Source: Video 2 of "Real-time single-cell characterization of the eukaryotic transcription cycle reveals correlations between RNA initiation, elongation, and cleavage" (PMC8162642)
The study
The authors film nascent RNA production from a hunchback reporter gene in living early Drosophila melanogaster embryos, and fit a model to the fluorescence of single nuclei to estimate transcription initiation, elongation and cleavage.

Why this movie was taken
It shows the control reporter, driven by the hunchback P2 enhancer and promoter, with 24 MS2 and 24 PP7 RNA stem loops alternating at the 5' end of the gene. Maternally supplied MCP-mCherry binds MS2 loops and PCP-eGFP binds PP7 loops, so sites of nascent RNA appear as fluorescent spots. Panels, left to right: mCherry (magenta), eGFP (green), merge. The grey nuclei are presumably the Histone-iRFP marker used for segmentation; the colours are read from the frames. The embryo is in nuclear cycle 14. Confocal maximum projections of 15 slices, one frame every 15 s; the clock (min:s) runs from 00:00 to 10:15, counted from the previous anaphase. Scale bar 10 µm.

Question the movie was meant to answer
How do the mCherry and eGFP spot signals from this reporter compare with each other over time?

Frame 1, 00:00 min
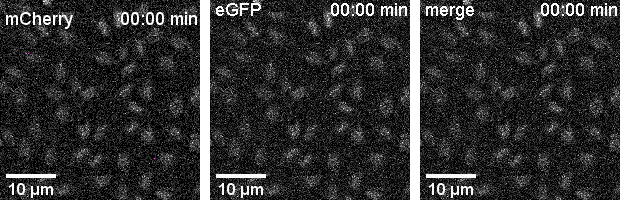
The syncytial embryo has just sent its nuclei through the thirteenth division, and the hunchback reporter in each daughter nucleus is still silent. Nuclei here share one cytoplasm beneath the plasma membrane; membranes will enclose them only later in cycle 14. The P2 enhancer and promoter are known from other work to respond to Bicoid, helped by Zelda, loading RNA polymerase II onto the gene. Each polymerase soon transcribes the alternating MS2 and PP7 loops at the 5' end, and maternal MCP-mCherry and PCP-eGFP bind them. Many nascent RNAs tethered at one locus make a spot, which fades once transcripts are cleaved and diffuse away. Because both loop sets sit on the same stretch of RNA, the two signals should rise and fall together, so this control tests whether the two reporters read the same RNA equally.

The histone-marked chromatin is compact, often elongated, and some bodies lie in close pairs, as expected of sister chromatin masses just after anaphase. Condensed mitotic chromatin generally blocks transcription, and nuclei must probably re-form, import factors and reload polymerase first. Neither coat protein marks a convincing nuclear spot; the few faint mCherry pixels are isolated and look like noise.

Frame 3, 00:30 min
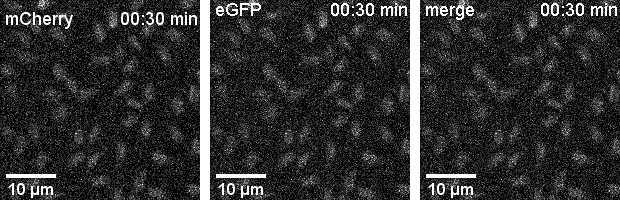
The reporter stays silent through this half minute while the daughter nuclei are still settling after division. Their histone-marked chromatin remains compact and often elongated, with no clear swelling or rounding, so there is no visible sign yet that interphase nuclei have re-formed. Many masses shift by about a micrometre or two, and neighbours do not all move the same way. That suggests local rearrangement rather than the whole embryo drifting; the remains of the spindles and cytoplasmic flow are probably moving them, though neither is labelled here.

MCP-mCherry appears only as one or two isolated pixels, at a different place in each frame and with no PCP-eGFP partner. A locus carrying nascent RNA should persist over successive frames and, in this reporter, bind both coat proteins, so this supports the earlier reading of noise. The absence of spots means too little RNA has built up to detect; it cannot tell whether polymerase has begun to reload at the promoter.

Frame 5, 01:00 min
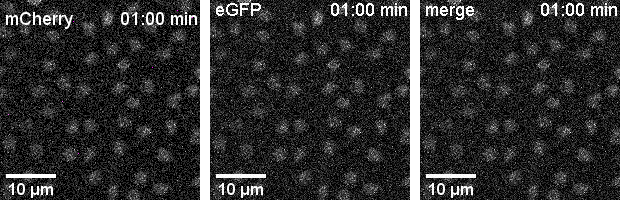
The daughter nuclei are now leaving mitosis: the elongated chromatin masses shorten and round up within half a minute, most of the change already visible at 00:45. Three masses that lay almost end to end in a chain become three separate, compact bodies, and the nuclei as a whole are more evenly spaced. The rounding fits chromosomes decondensing inside re-forming envelopes, although no envelope marker is present and the masses have not clearly swollen. Spacing is probably set by microtubule asters and cortical actin that push neighbouring nuclei apart, as known from other work on the syncytial embryo; neither is labelled here.

The reporter still shows no nascent RNA. MCP-mCherry marks only scattered single pixels, several between nuclei, none persisting or matched by PCP-eGFP. Nuclear recovery therefore visibly precedes detectable transcription, as expected if polymerase must load and copy many loops before a spot rises above background.

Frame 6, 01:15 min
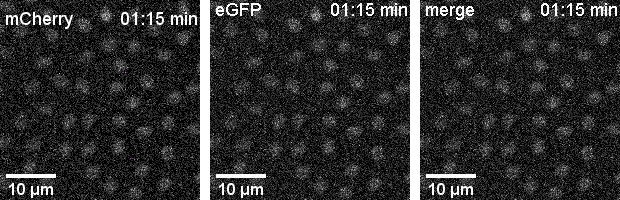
The cortex carrying the daughter nuclei is stretching. On one side of the field the nuclei move outward together by about 1 to 1.3 µm, central nuclei follow by only about 0.6 µm, and many on the opposite side shift less than a micrometre, several of them the other way. Distances between nuclei therefore grow along that axis, by roughly 0.4 µm for every 10 µm in these 15 s. Drift of the whole embryo cannot do this, and each nucleus wandering alone would not be graded. Flow of cortex and cytoplasm, or pushing by the unlabelled microtubule-actin network after division, fits better. In other Drosophila embryos, collective nuclear displacements follow anaphase and are attributed to mechanical coupling between nuclei (PMC3813724).

The chromatin stays compact and mostly rounded, with no swelling beyond the noise, so decondensation is not visibly further along than at 01:00.

The reporter remains undetectable. The isolated MCP-mCherry specks seen at 01:00 are gone, and the new ones also lie outside the chromatin without PCP-eGFP partners. They are still noise, and the two coat proteins cannot yet be compared.

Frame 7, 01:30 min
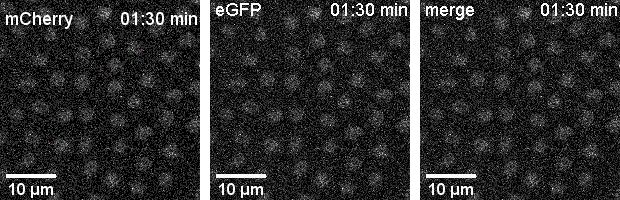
The daughter nuclei are continuing to re-form. Several chromatin masses that were flattened or wedge-shaped at 01:15 are now rounder and a little broader, with their histone signal spread more evenly. This is the first hint of swelling, as expected when chromosomes decondense and the new nucleus imports protein, though the noise makes the size change tentative.

The nuclei are also still moving in regional groups. Those on one side of the field shift together by roughly 1 to 1.5 µm, central ones barely move, and a few on the far side edge the opposite way. This unequal, partly diverging motion further weakens simple embryo drift as the explanation and fits cortical flow or mutual spacing by the unlabelled cytoskeleton.

The reporter is still undetectable: the few MCP-mCherry pixels are in new places, without PCP-eGFP partners, and the one beside a nucleus lies outside its chromatin. Nuclear recovery is still running ahead of visible transcription.

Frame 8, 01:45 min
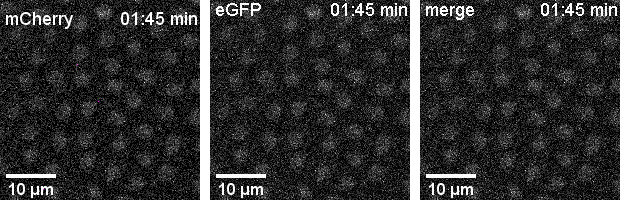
The daughter nuclei are still recovering from mitosis, and their chromatin seems to be loosening a little further. One nucleus near the centre, compact and relatively bright at 01:30, now has a wider, fainter and more even histone signal while staying in place. A few neighbours look similarly diffuse, but others are unchanged within the noise. This modestly supports the swelling suggested earlier, probably from decondensation and nuclear import.

Nuclei on one side of the field move together toward the centre by about 1 to 1.5 µm, while central nuclei and those on the opposite side shift much less. The layer is therefore being locally compressed, which suits cortical flow still settling after division better than rigid embryo drift.

The reporter remains undetectable. Two lone MCP-mCherry pixels lie outside the chromatin, at new positions and without PCP-eGFP, so they are most likely noise again. Any polymerases already loaded carry too few loops to see.

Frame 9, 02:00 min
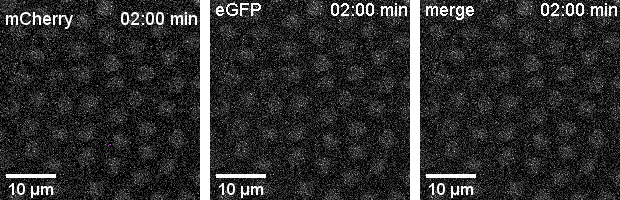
Almost the whole nuclear layer is now being carried one way through the embryo's cortex, but at unequal speed. Nuclei on the trailing side move about 1 to 1.5 µm in this quarter minute, central ones about 0.6 to 0.8 µm, and those on the leading side mostly about 0.2 to 0.4 µm. The shared part could be flow of cortex and cytoplasm or drift of the embryo. Because the rear keeps gaining on the front, the layer is still being compressed along the direction of travel, and drift alone would not do that.

The nuclei are visibly swelling. Their histone signal is fainter and more diffuse, and the typical outline has widened since 01:45. This fits continuing decondensation and nuclear import, although a change in focus or noise could contribute.

The hunchback reporter remains undetectable. The only MCP-mCherry speck lies just outside a nucleus's chromatin, with no PCP-eGFP partner, so it is probably noise. Two minutes after anaphase, nascent RNA is still below detection.

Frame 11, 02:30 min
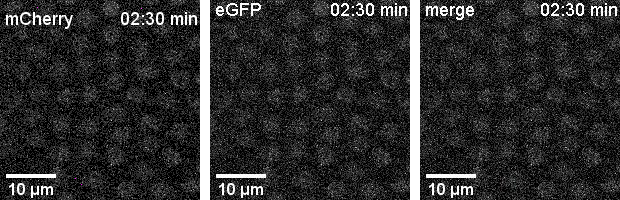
The daughter nuclei are expanding back into interphase form. Across most of the layer the histone signal has become fainter and is spread over broader, softer-edged discs, and the change runs the same way through 02:15 and 02:30. A fixed amount of chromatin filling a larger volume would look like this, as decondensation and nuclear import predict. Because dimming persists alongside broadening, swelling is now better supported than at 02:00, although a focus change could still add to the blur.

The nuclear layer is still flowing, unevenly. Nuclei on one side advance about 2 µm, those opposite about 1 to 1.5 µm, and those at the leading edge barely advance, with some slipping sideways instead. This keeps the local compression going and again argues against drift alone.

The hunchback reporter remains undetectable. MCP-mCherry shows only scattered pixels that change place each frame without PCP-eGFP partners, so recovering nuclear structure still precedes visible nascent RNA.

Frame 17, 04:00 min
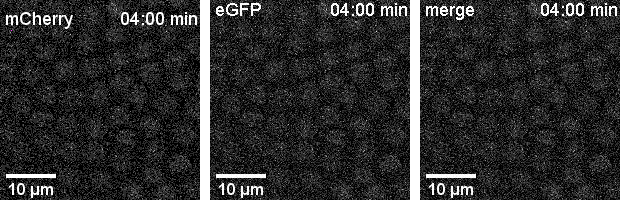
The nuclear layer reverses its flow while the daughter nuclei reach early interphase form. The nuclei advance about another micrometre until 03:00, nearly stop around 03:00 to 03:15, then travel back about 1 to 1.5 µm by 04:00. Net movement is therefore small although the layer has not yet settled, and the compression that accompanied the advance eases as it returns. This looks like recoil of a deformed, mechanically coupled cortex, though nothing labelled here reports force. In other embryos, nuclei move collectively after anaphase and approach new equilibrium positions during the following interphase (PMC3813724).

The histone signal has spread into wider, even discs, and the typical nuclear area grows by about a quarter since 02:30, so swelling continues.

The hunchback reporter is still silent. MCP-mCherry again gives only fleeting specks, none with a PCP-eGFP partner. At about 1.5 kb per minute, a rate measured on a related hunchback reporter (PMC7738189), copying 5' loops should take only a minute or two, and in earlier cycles hunchback spots can appear about 150 s after mitosis (PMC6221364). The silence so far therefore probably reflects late or sparse polymerase loading, or too little RNA to detect, rather than slow elongation.

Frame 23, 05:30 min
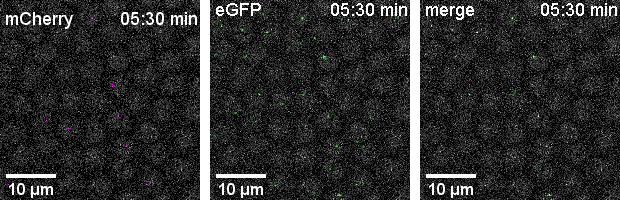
The hunchback reporter has switched on. From 04:30 PCP-eGFP marks small foci in a few nuclei. At 04:45 MCP-mCherry joins at two of these loci near the centre, and both signals stay at these sites through 05:30. Persistence and pairing are what nascent RNA tethered at a gene should give, and what the earlier pixels lacked. Polymerases have probably escaped the promoter and copied enough loops to rise above background.

Onset is staggered: by 05:30 PCP-eGFP marks well over a dozen sites, while many nuclei still show none. Variable promoter activation or chance in loading the first polymerases could explain this.

MCP-mCherry spots are fewer and smaller, and some of its pixels still lack a partner. Since the loops alternate on the same RNA, the gap more likely reflects brightness, background or display threshold than separate transcription. The nuclei are broad, evenly spaced discs, so detectable transcription has followed their recovery.

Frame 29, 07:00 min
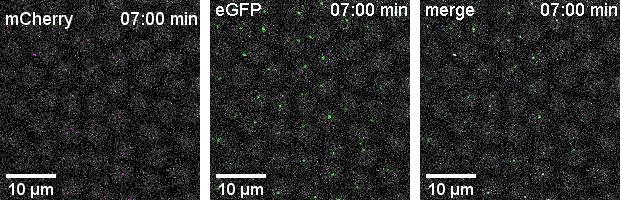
More nuclei are now transcribing the hunchback reporter, and active loci are carrying more nascent RNA. PCP-eGFP sites rise from well over a dozen to roughly thirty by 07:00, and several grow brighter, as expected if new loci switch on while polymerases keep loading onto active ones. The first polymerases may not yet have reached the 3' end, so loading would outpace cleavage; the frames cannot show that directly.

The two coat proteins agree in place but not in steadiness. At one locus near the upper centre, MCP-mCherry is strong at 06:15, missing at 06:30, back at 06:45 and nearly gone at 07:00, while PCP-eGFP persists throughout. Because both loop sets lie on the same RNA, this flicker probably reflects dim MCP-mCherry near the display threshold rather than transcripts leaving and returning. By 07:00 other loci show clear pairs, supporting shared RNA.

The nuclei barely move, so the layer has settled.

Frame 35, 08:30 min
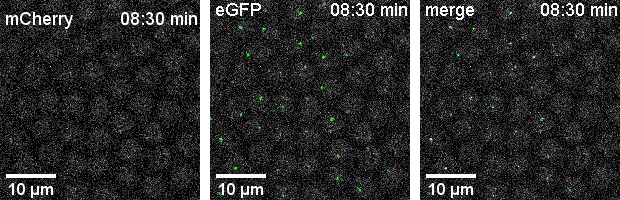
The active hunchback reporter loci are still accumulating nascent RNA, while few new loci join them. PCP-eGFP marks only slightly more sites than at 07:00, somewhat over thirty, yet their summed signal rises by about 60% to 08:30. The histone signal does not brighten, so refocusing is an unlikely explanation. Polymerases are therefore probably still being loaded faster than finished transcripts are cleaved away. A related 5.2 kb hunchback reporter at about 1.5 kb per minute would take a little over three minutes to cross (PMC7738189); if this gene is similar, its first polymerases should be nearing or passing the 3' end about now. Individual loci differ: one toward the lower left brightens strongly while others fade.

MCP-mCherry follows PCP-eGFP only roughly. At the upper-central locus both last through every frame, MCP-mCherry strongest around 07:45 to 08:00. At a strong PCP-eGFP site just below centre, MCP-mCherry disappears at 07:30 and returns at 07:45 while PCP-eGFP continues. Nearly all the larger MCP-mCherry spots sit on PCP-eGFP sites, but their extent does not keep rising with the PCP-eGFP signal. Because MCP-mCherry is shown only when it passes a display cutoff, this supports a detection limit over loss of the shared RNA.

The nuclei stay broad and nearly stationary.

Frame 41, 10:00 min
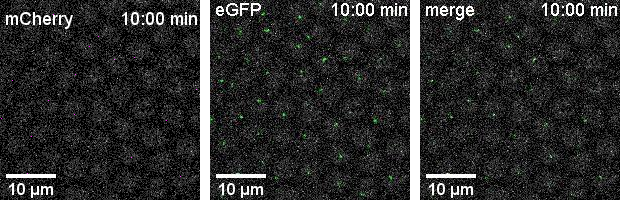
The hunchback reporter is passing its peak: about as many loci stay active, but together they carry less nascent RNA. PCP-eGFP still marks somewhat over thirty sites, while their summed signal falls by about 30% between 08:30 and 09:45 and partly recovers at 10:00. MCP-mCherry declines as well, with fewer and smaller spots. Once the first transcripts are being cleaved, weaker or intermittent polymerase loading would give this; bleaching or a small focus change could contribute. Neither explains everything, because one locus toward the right more than doubles its PCP-eGFP signal between 09:30 and 10:00 and shows MCP-mCherry by then. Promoter bursting is one possible cause of the differences between loci, although the frames cannot separate initiation from cleavage.

At some loci the two coat proteins fade together. The site just below centre loses much of its PCP-eGFP by 08:45, and MCP-mCherry is mostly absent from 09:00. An upper-left site dims from 08:45 to 09:30, and its MCP-mCherry is gone from 09:15. Such shared falls are what loops on one RNA should give. At the upper-central locus, however, PCP-eGFP persists in every frame while MCP-mCherry drops out at 08:45, 09:00 and 09:30 and returns only weakly, which again favours dim detection there over loss of RNA.

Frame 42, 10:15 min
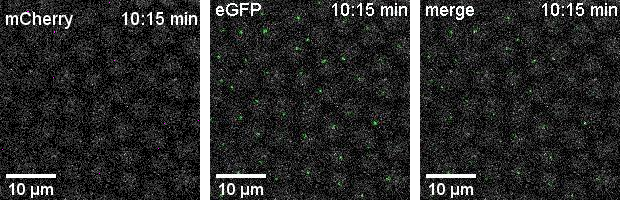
The hunchback reporter is still transcribing at thirty-odd PCP-eGFP sites in nuclei that barely move. Fifteen seconds is short compared with the minutes a polymerase probably needs to cross the gene, so most loci keep much of their nascent RNA and the summed PCP-eGFP signal falls only by about a tenth. One left-of-centre site loses roughly a third of its PCP-eGFP together with its MCP-mCherry, which could be transcript release or the locus shifting in depth. A site to the right of the upper-central locus becomes clearer in PCP-eGFP, but one frame cannot establish a burst.

MCP-mCherry persists with PCP-eGFP at the upper-central and right-hand loci and appears at an already bright PCP-eGFP site at the upper left. It disappears from two other upper sites where PCP-eGFP remains, though somewhat dimmer, and three of its eight spots have no clear partner. MCP-mCherry is now at its sparsest since soon after onset, so noise makes up a larger share of what is shown. The frame supports shared RNA at paired loci, but intermittent MCP-mCherry prevents judging proportional intensities at any one locus by eye; that needs quantified spot traces.

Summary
The hunchback P2 enhancer and promoter load polymerases that copy alternating MS2 and PP7 loops. MCP-mCherry and PCP-eGFP bind these loops, so nascent RNA tethered at one gene appears as a paired spot until it is released. At 00:00 the daughter nuclei, just past anaphase, hold compact, elongated chromatin and no spots. The chromatin masses round up by 01:00, then swell: nuclear area grows about half by 02:30 and roughly doubles by 05:30 while the histone signal thins. During this recovery the nuclear layer stretches, is carried one way and compressed, reverses at about 03:00 to 03:15, and comes to rest after about 04:15.

PCP-eGFP foci appear from 04:30, and MCP-mCherry joins at two loci by 04:45. Active sites reach roughly thirty by 07:00 and stay at thirty-odd, but the nascent RNA they carry does not plateau. Summed PCP-eGFP signal keeps rising to a peak at 08:30, about four minutes after onset, then falls by about a quarter by 10:15. Loading that first outruns cleavage and is then overtaken by it would probably give this; bleaching could add to the fall, and two colours on the same 5' RNA cannot separate initiation from cleavage.

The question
The two signals report the same loci and partly the same changes. Neither forms convincing spots before 04:30. From about 04:15 on, roughly three quarters of all MCP-mCherry specks, and nearly all of the larger ones, sit on PCP-eGFP sites, where chance would give one or two per cent. They also covary: MCP-mCherry is shown at about 7% of the dimmest PCP-eGFP sites but 55% of the brightest, and within single loci it tends to appear when PCP-eGFP is brighter, weakly but beyond chance. Both fade together at the below-centre and upper-left loci after 08:30. The companion movie, with MS2 at the 5' end and PP7 at the 3' end, behaves differently: MCP-mCherry spots precede PCP-eGFP by about a minute or more. No such lead is seen here, as expected for interlaced loops.

They agree less well frame by frame. MCP-mCherry is sparser and drops out at 06:30, 08:45, 09:00 and 09:30 at the upper-central locus while PCP-eGFP persists, and its extent levels off from about 06:00 while PCP-eGFP climbs to 08:30. The movie draws MCP-mCherry as all or none, so a display cutoff on a dim signal is the likeliest cause. Proportional intensity needs the original single-locus traces.

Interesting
1. Onset is staggered: first foci appear near 04:30, but sites accumulate until about 07:00. Nuclei may differ in promoter activation, or in when they cross detection. I am confident of the spread, not its cause. Brighter tagging, plus onset compared with each nucleus's Bicoid level and mitotic exit time, would test this.

2. The colour balance seems to vary between loci. An upper-left site carries more MCP-mCherry than other loci of similar PCP-eGFP brightness over most of 05:15 to 09:00, and the spread between loci exceeds what shuffling predicts. Loop occupancy, local coat-protein supply or depth could differ. Confidence is moderate that the difference exists and low about its cause. Swapping fluorophores and varying coat-protein dose would test it.

3. The nuclear layer moves out and back before spots appear. Collective displacement after anaphase is known in other Drosophila embryos (PMC3813724), and recoil of a mechanically coupled cortex fits the unequal, reversing motion better than drift. Imaging myosin and microtubules, or perturbing them, would test the mechanism. The order relative to transcription may be coincidental.

